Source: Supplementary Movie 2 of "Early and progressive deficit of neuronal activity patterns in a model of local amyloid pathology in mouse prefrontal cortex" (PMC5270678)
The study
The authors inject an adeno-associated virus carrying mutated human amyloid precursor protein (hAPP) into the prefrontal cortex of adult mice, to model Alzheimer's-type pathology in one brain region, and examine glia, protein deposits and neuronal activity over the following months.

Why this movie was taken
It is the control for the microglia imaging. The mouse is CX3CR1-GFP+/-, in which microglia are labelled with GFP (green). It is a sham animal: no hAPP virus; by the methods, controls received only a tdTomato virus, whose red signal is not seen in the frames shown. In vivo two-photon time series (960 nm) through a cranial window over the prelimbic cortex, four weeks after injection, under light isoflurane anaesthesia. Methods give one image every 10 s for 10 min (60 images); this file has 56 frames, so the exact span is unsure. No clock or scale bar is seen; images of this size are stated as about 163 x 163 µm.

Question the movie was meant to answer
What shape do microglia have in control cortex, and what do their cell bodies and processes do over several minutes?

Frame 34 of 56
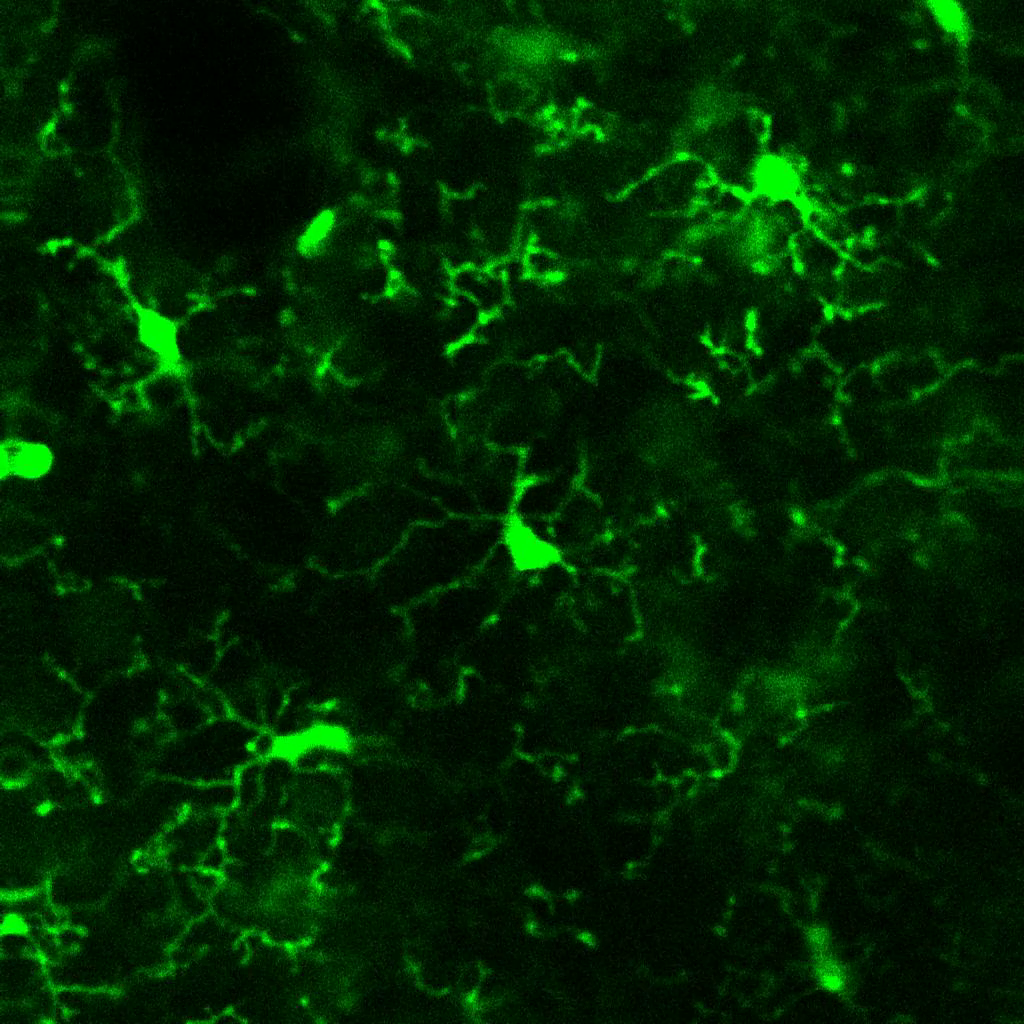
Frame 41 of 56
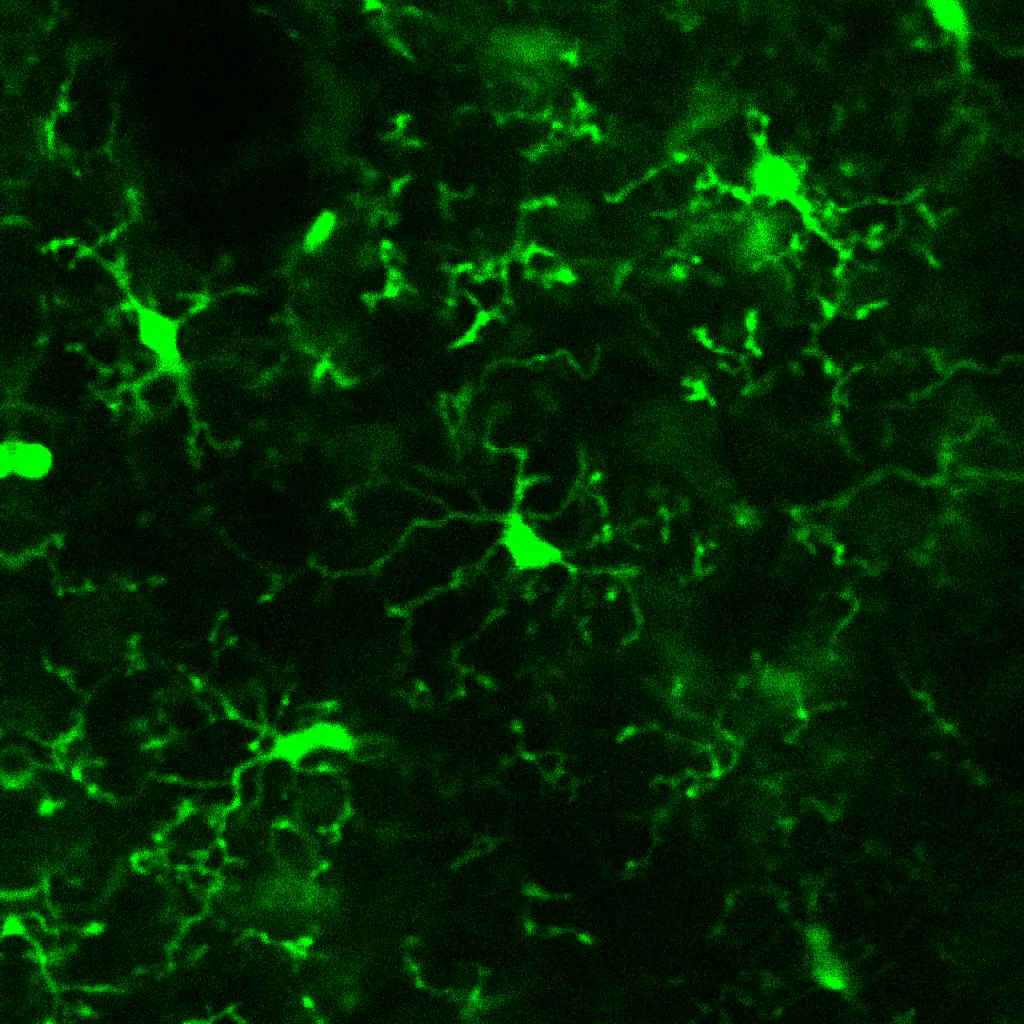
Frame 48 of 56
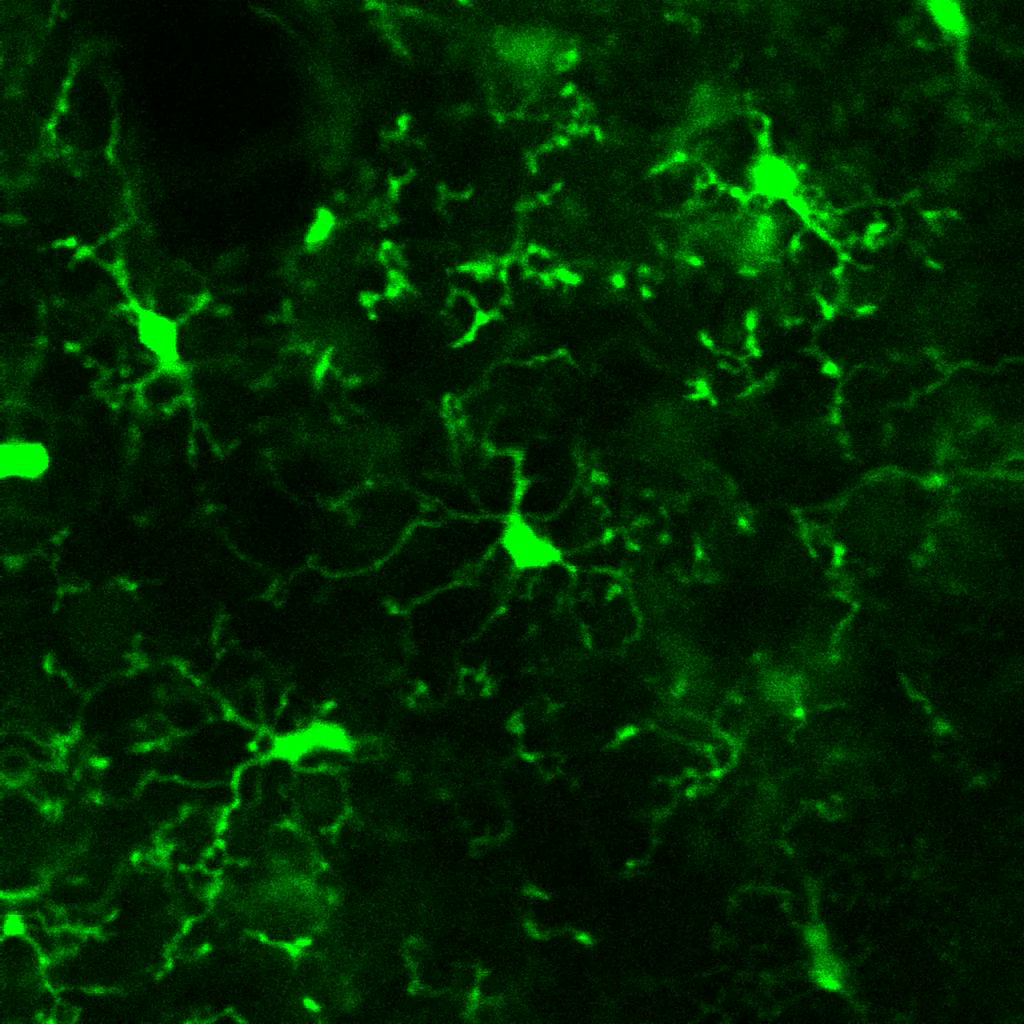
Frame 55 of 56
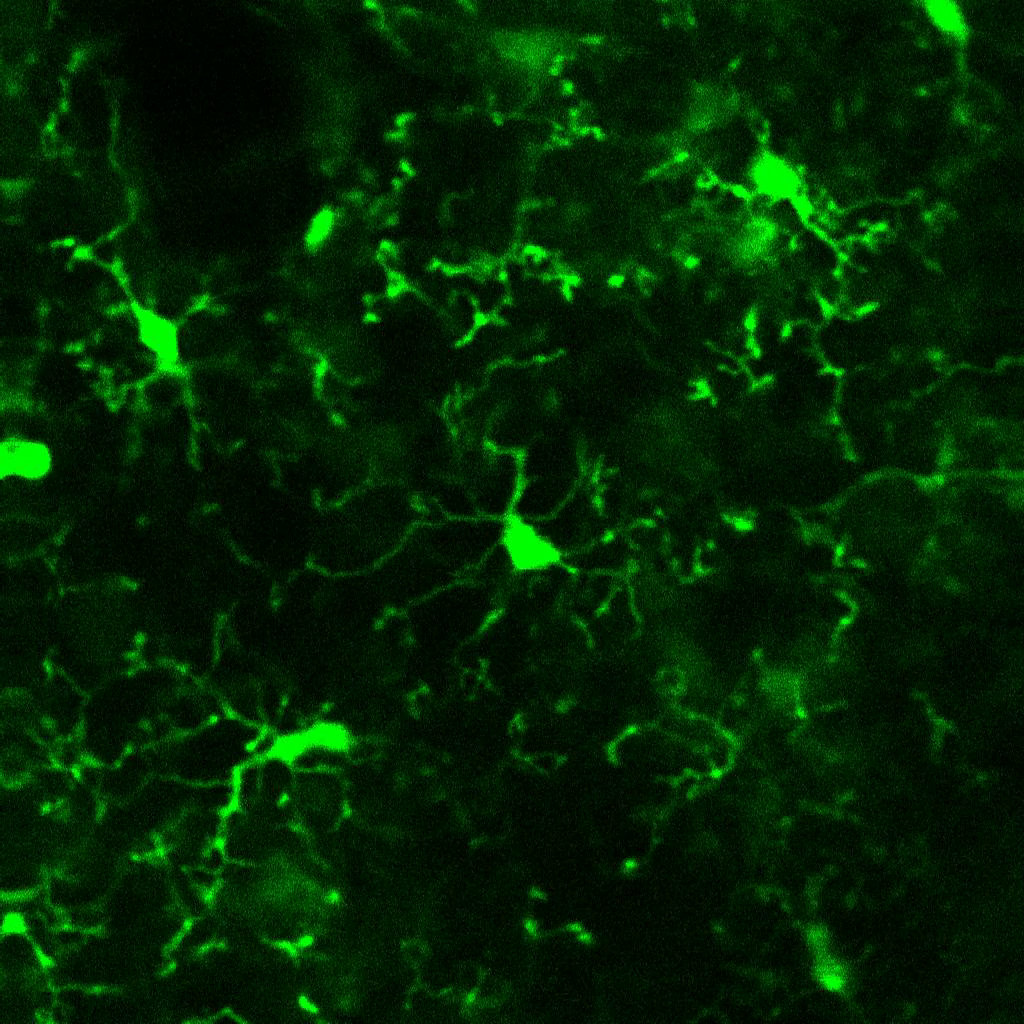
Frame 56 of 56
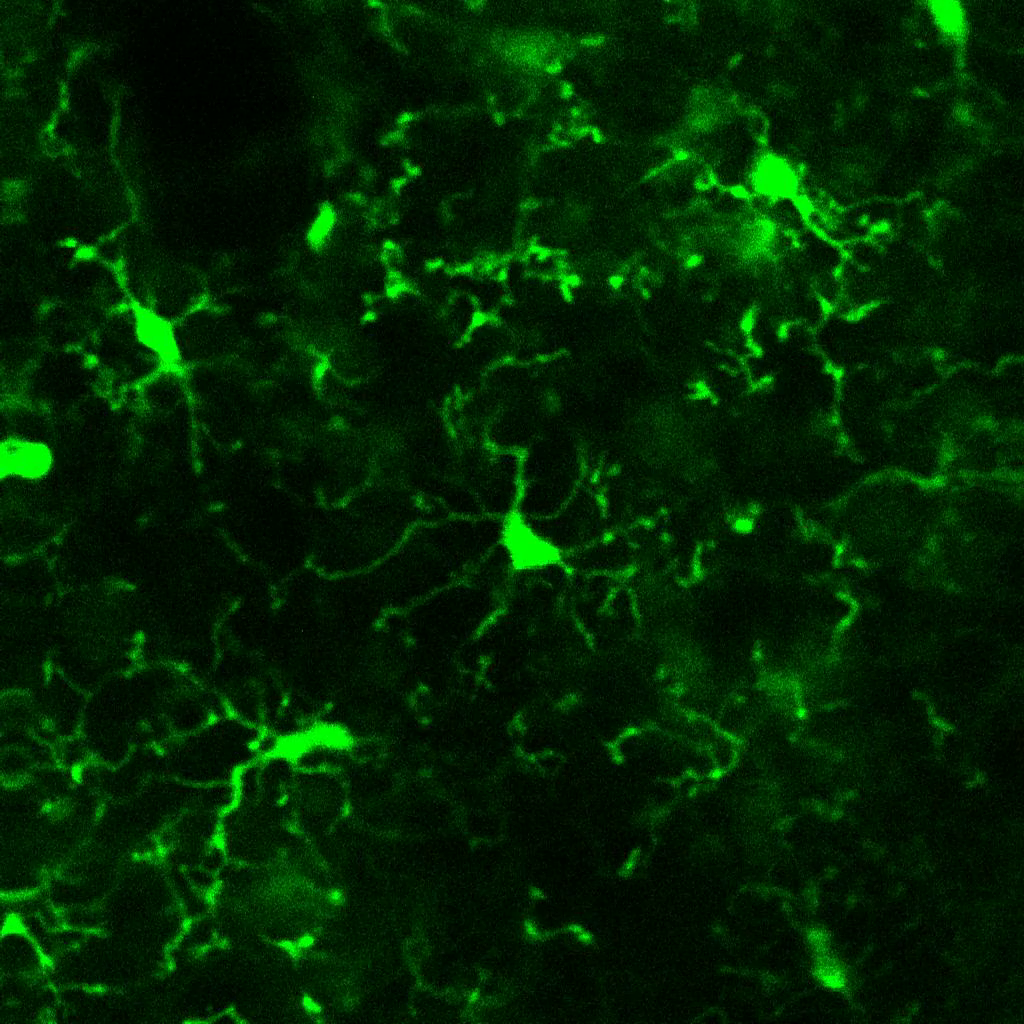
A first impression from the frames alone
Row of bright knobs builds up along a nearly straight line joining two arbors. Seen: from about frame 40 several separate rounded knobs appear or brighten in a row continuing the arbor piece's side branch. By frames 43-56 the branch and knobs form an almost straight line of roughly 30-40 µm. A very faint strand lay on about this line in some earlier frames (for example 16-18 and 26). Established: microglial tips normally spread in many directions and neighbouring arbors tend to avoid overlap. Inference: tips from one or two cells may be following one unlabelled linear structure (axon, dendrite or capillary), or one thin process may be filling with varicosities as cytoplasm moves along it. The notes mention the knobs but not the alignment or the earlier faint track.

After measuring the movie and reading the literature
Row of bright microglial knobs: chance, ordinary probing
In one spot of a healthy mouse brain, several microglial tips brightened within a few minutes and looked like beads on a line, but they arrived from different directions, fit a line no better than other knobs in the field, and are best read as ordinary probing.

Microglia in healthy cortex hold their bodies nearly still while fine branches probe the tissue. The first reader saw a row of bright knobs build up in this control movie and suggested tips following a hidden linear structure, or one process filling with beads.

First, what cannot be tested: there is no depth series and no second colour during the movie, and the arbor pieces cannot be traced to somata. Cause, depth and cell identity stay open. This is one event in one usable time series; neither of the two other movies can test it.

The brightening is real. The strip rises from 47 to 81 grey levels, and among 20,000 random strips the largest gain overlaps it: 35.8, against 28.5 elsewhere and losses to 23.9. It was chosen after looking. There are no repeated frames or lateral drift, and the whole-field knob count is steady, though two of four soma windows change, so a local depth change is possible.

The line is not supported. Six late knobs scatter 1.4 µm about their best line, and 34% of 1,008 comparable windows are as straight or straighter. The faint strand exists from frame 1, but it fades, and the left tip and leading right knob end about 2.4 µm to one side.

Nor do beads move along it. One left tip advances at about 1.0 µm/min, if frames are 10 s apart, and stops. On the right, close frames show a short process slanting down-left in frames 39-44, oblique to the row, while other knobs light up at near-fixed places. The diagonal in the first kymograph is therefore not proof of a travelling knob. The gap of about 4 µm is dimmer than the knobs but above background.

Closing fronts are not special: the field has 15 sites where two bright fronts move in on a gap, including this row, and 23 where both withdraw.

Fig. 3A1-C1 appears to show this field with its red neuronal label. No red fibre runs along the row; two other red neurites lie near its right half. An unlabelled fibre remains possible. The paper reports shape and area only; the supplement holds captions.

Best reading: independent surveillance tips that happen to group. Knob-ended moving processes in normal cortex are known. Convergence on a focal point differs, as nothing meets here. A halt of the left tip before another cell, or of the right process at the red neurite, is possible but untested. A z-stack series with two-colour microglia and labelled neurites would decide.

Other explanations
(a) Tips following one unlabelled linear structure: ~6%. For: a parallel faint strand exists from frame 1; the left tip runs parallel to it. Against: alignment no better than chance, right process oblique, tips ~2.4 µm off the strand, no red fibre along the row in Fig. 3B1/C1. tdTomato labels only some cells, so an unlabelled fibre is not excluded.
(b) One thin process filling with varicosities: ~4%. For: knobs light up at near-fixed places. Against: the left tip translates, the right process slants across, the gap never fills brightly.
(c) Local depth change bringing tips into plane as main cause: ~8%. For: knobs brighten in place, strand dims, two soma windows change. Against: steady knob count, stable out-of-focus blobs, left tip moves laterally.
(d) Convergence on a focal point (MPC, injury, photodamage): ~4%. For: fronts come from two sides. Against: no shared meeting point; hooked branch near (600,350) withdraws.
Contact avoidance could explain the left tip's stop; untested, no separate weight.

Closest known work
Nearest: PMC2970556 (passages read): moving microglial processes with bulbous endings contact spines, dendrites and terminals in normal visual cortex in vivo. Same: knob-ended moving tips in healthy cortex. Left as new: nothing firm; only the local grouping in one spot.
PMC5237828 (passages read): processes from one to four microglia converge on a focal point within minutes, raised by seizures or glutamate. Differs: no focal point or treatment here.
PMC6513965 (passages read): surveillance under isoflurane; damage-directed velocity 1.2-1.6 µm/min in controls. Similar speed order, different setting.
PMC8128155 (review, passages read): processes align along the axon initial segment; closest to the reader's idea, but no axon is shown here.
PMC12157663 (abstract only): non-overlapping microglial processes, mechanism unknown.
PMC4323526: could not be opened.

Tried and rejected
My own first reading, two groups of tips advancing along the line toward each other, is withdrawn for the right side: the path tracker ran at its step limit, and close frames show an oblique process plus knobs lighting in place. The earlier right-knob speed (~1.3 µm/min) joined two positions and is dropped. Straight alignment: no better than chance, whole-field and local tests. Red guide fibre along the row: none seen, though the panels show other neurites. Repeats, drift, bleaching: none. Whole-field focus change: not seen; local change not excluded.

